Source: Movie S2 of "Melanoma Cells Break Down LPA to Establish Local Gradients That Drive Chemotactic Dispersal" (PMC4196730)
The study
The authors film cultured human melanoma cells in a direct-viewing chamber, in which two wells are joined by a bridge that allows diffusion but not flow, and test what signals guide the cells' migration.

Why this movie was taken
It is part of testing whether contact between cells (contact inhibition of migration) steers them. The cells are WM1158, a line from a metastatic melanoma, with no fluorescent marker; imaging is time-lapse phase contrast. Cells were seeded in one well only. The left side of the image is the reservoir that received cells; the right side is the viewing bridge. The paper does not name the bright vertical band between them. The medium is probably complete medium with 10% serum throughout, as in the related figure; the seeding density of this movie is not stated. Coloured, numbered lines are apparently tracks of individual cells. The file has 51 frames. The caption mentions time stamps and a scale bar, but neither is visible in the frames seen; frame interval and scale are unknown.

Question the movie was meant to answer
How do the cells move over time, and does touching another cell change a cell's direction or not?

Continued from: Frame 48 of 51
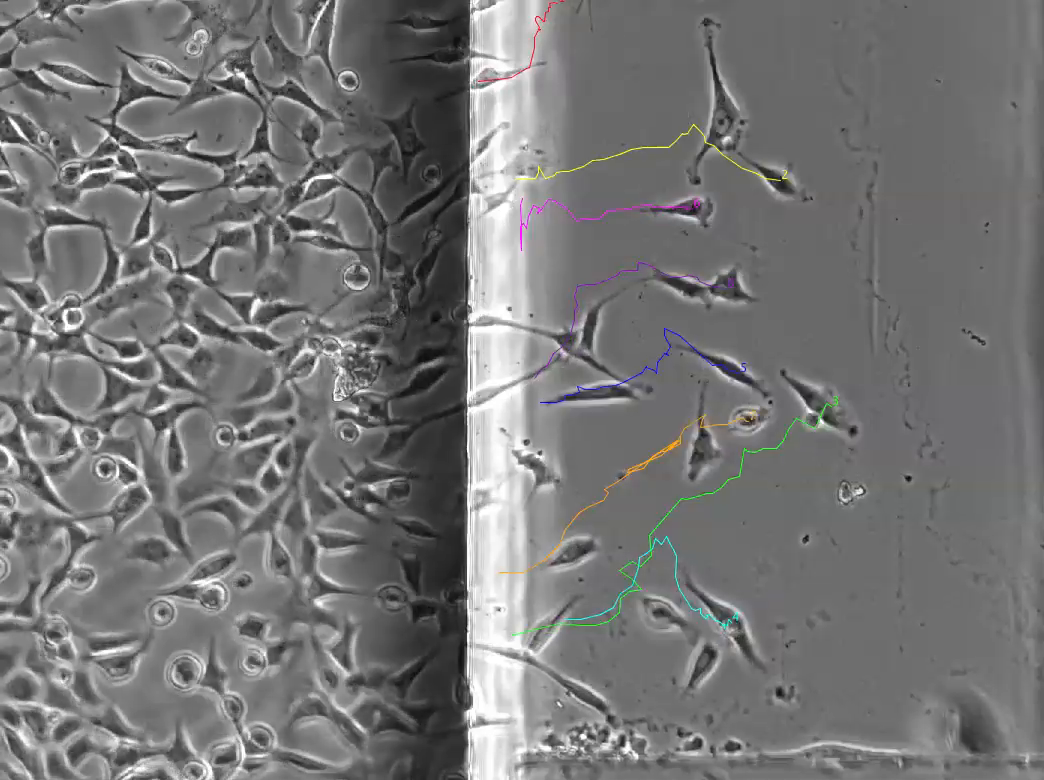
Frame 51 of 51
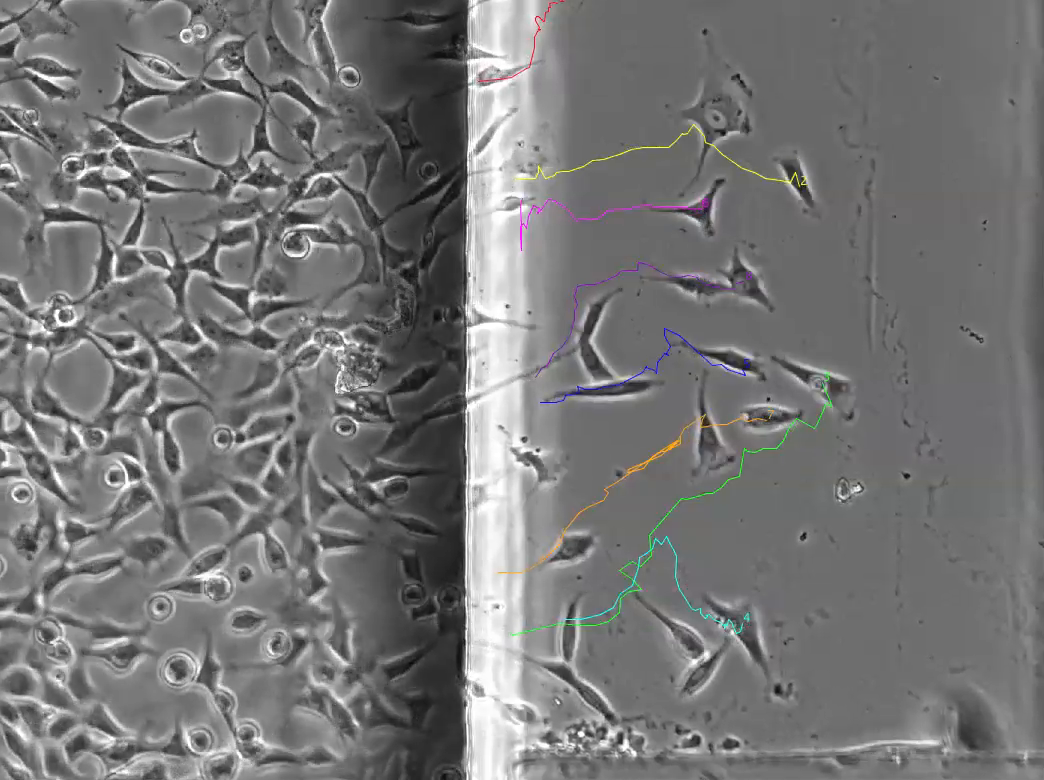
The melanoma cells finish the movie well spread over the bridge, still mixing contact with both turning and persistence. Cell 7 stays round through frame 49, then re-elongates outward without visible division, so its rounding was probably reversible loss of adhesion. It now points toward cell 3, which shifts along the band as cell 7 and cell 5 come close behind. Contact might have deflected cell 3, but neither follower reverses.

The large cell stretches a process to cell 2's rear at frame 49. Cell 2 then swings to lie along the band, shifts sideways and part of the way back, and stands clear by this frame as that process draws in. This could be a brief response to touch on both sides, but neither cell has yet taken a lasting new course. The large cell also loses its other long process and flattens into a fan. By cell 4, the oval neighbour stretches up to the other follower without recoil.

In the well, the loose round cell drifts back away from the bridge, supporting passive movement.

Overall, contact sometimes precedes turning but does not reliably cause it, so contact inhibition alone explains the outward spread poorly. A diffusible cue remains plausible but untested here, and random dispersal from a crowded well could contribute.

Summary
The WM1158 melanoma cells spread from a crowded well onto nearly bare bridge by individual mesenchymal crawling, often close to neighbours. Their spindle, wedge and fan shapes suggest cycles of actin-driven protrusion, adhesion and rear retraction, though no molecules were labelled. Frame interval is unknown, so times are frames. At frame 1 the well held many polarised cells, with a few already at the lower band. Cell 1 was the first tracked (frame 4); by frames 11–13 cells 3, 4 and 7 had crossed the band. Cells 2, 5, 6 and 8 followed. By frame 51 these seven had moved outward by roughly one and a half to three lengths of an elongated cell, with stalls, turns and reversals; only cells that left the well were tracked, which favours outward tracks. Cell 1 instead turned along the band and was overtaken by its follower. The well stayed crowded, with a few probable divisions (frames 6, 8 and 27) among mixed local movements.

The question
Partly answered. The cells move outward irregularly, and touching a neighbour does not reliably change direction. Cell 3 pressed against cell 4's rear without recoil (frames 13–15), and the pair stayed together, apart from brief separation, until about frame 28. A large cell appeared to push its lamella past a touching spindle and crawl on, while the spindle drew back (frames 26–33). Cell 4 reversed while cell 3 continued (frames 28–33), and cell 2 turned away from the large cell, which did not recoil (frames 39–44). So responses, where seen, were one-sided, and cells 6 (frame 29) and 3 (frame 36) turned without visible collision. Strong contact inhibition therefore looks unlikely as the main driver. Many contacts were side-on or from behind, and contact inhibition is known to be clearest head to head (PMC4761371), so weak effects remain possible. Diffusible guidance is untested here; in other work, blocking LPA receptors or depleting the LPA-degrading enzyme LPP3 reduced WM1158 invasion (PMC5665449).

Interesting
Cells sometimes travelled along shared or repeated paths. Cell 3's early track nearly overlies cell 4's, and cell 7 retraced its own line (frames 24–33). Deposited matrix could guide them, or polarity may flip along a fixed axis. Low confidence; stain fibronectin and laminin, and test fresh cells on tracks left after gentle cell removal.

Some neighbours stayed close for long periods: cells 3 and 4, and cell 8 with the cell at its rear (about frames 40–51). Adhesion might couple their movement. The proximity is clear, its cause uncertain; image cadherins, deplete N-cadherin if present, and compare heading correlations with equally spaced, non-touching cells.

Rounding was sometimes reversible without visible division: cell 7 rounded by frame 48 and re-elongated by frame 51, a cell near the band did so at frames 41–46, and well cells did likewise (frames 17–20). Transient adhesion loss or high contractility is possible, with moderate confidence. Nuclear, myosin and adhesion reporters would distinguish this from aborted mitosis; ROCK inhibition would test contractility.

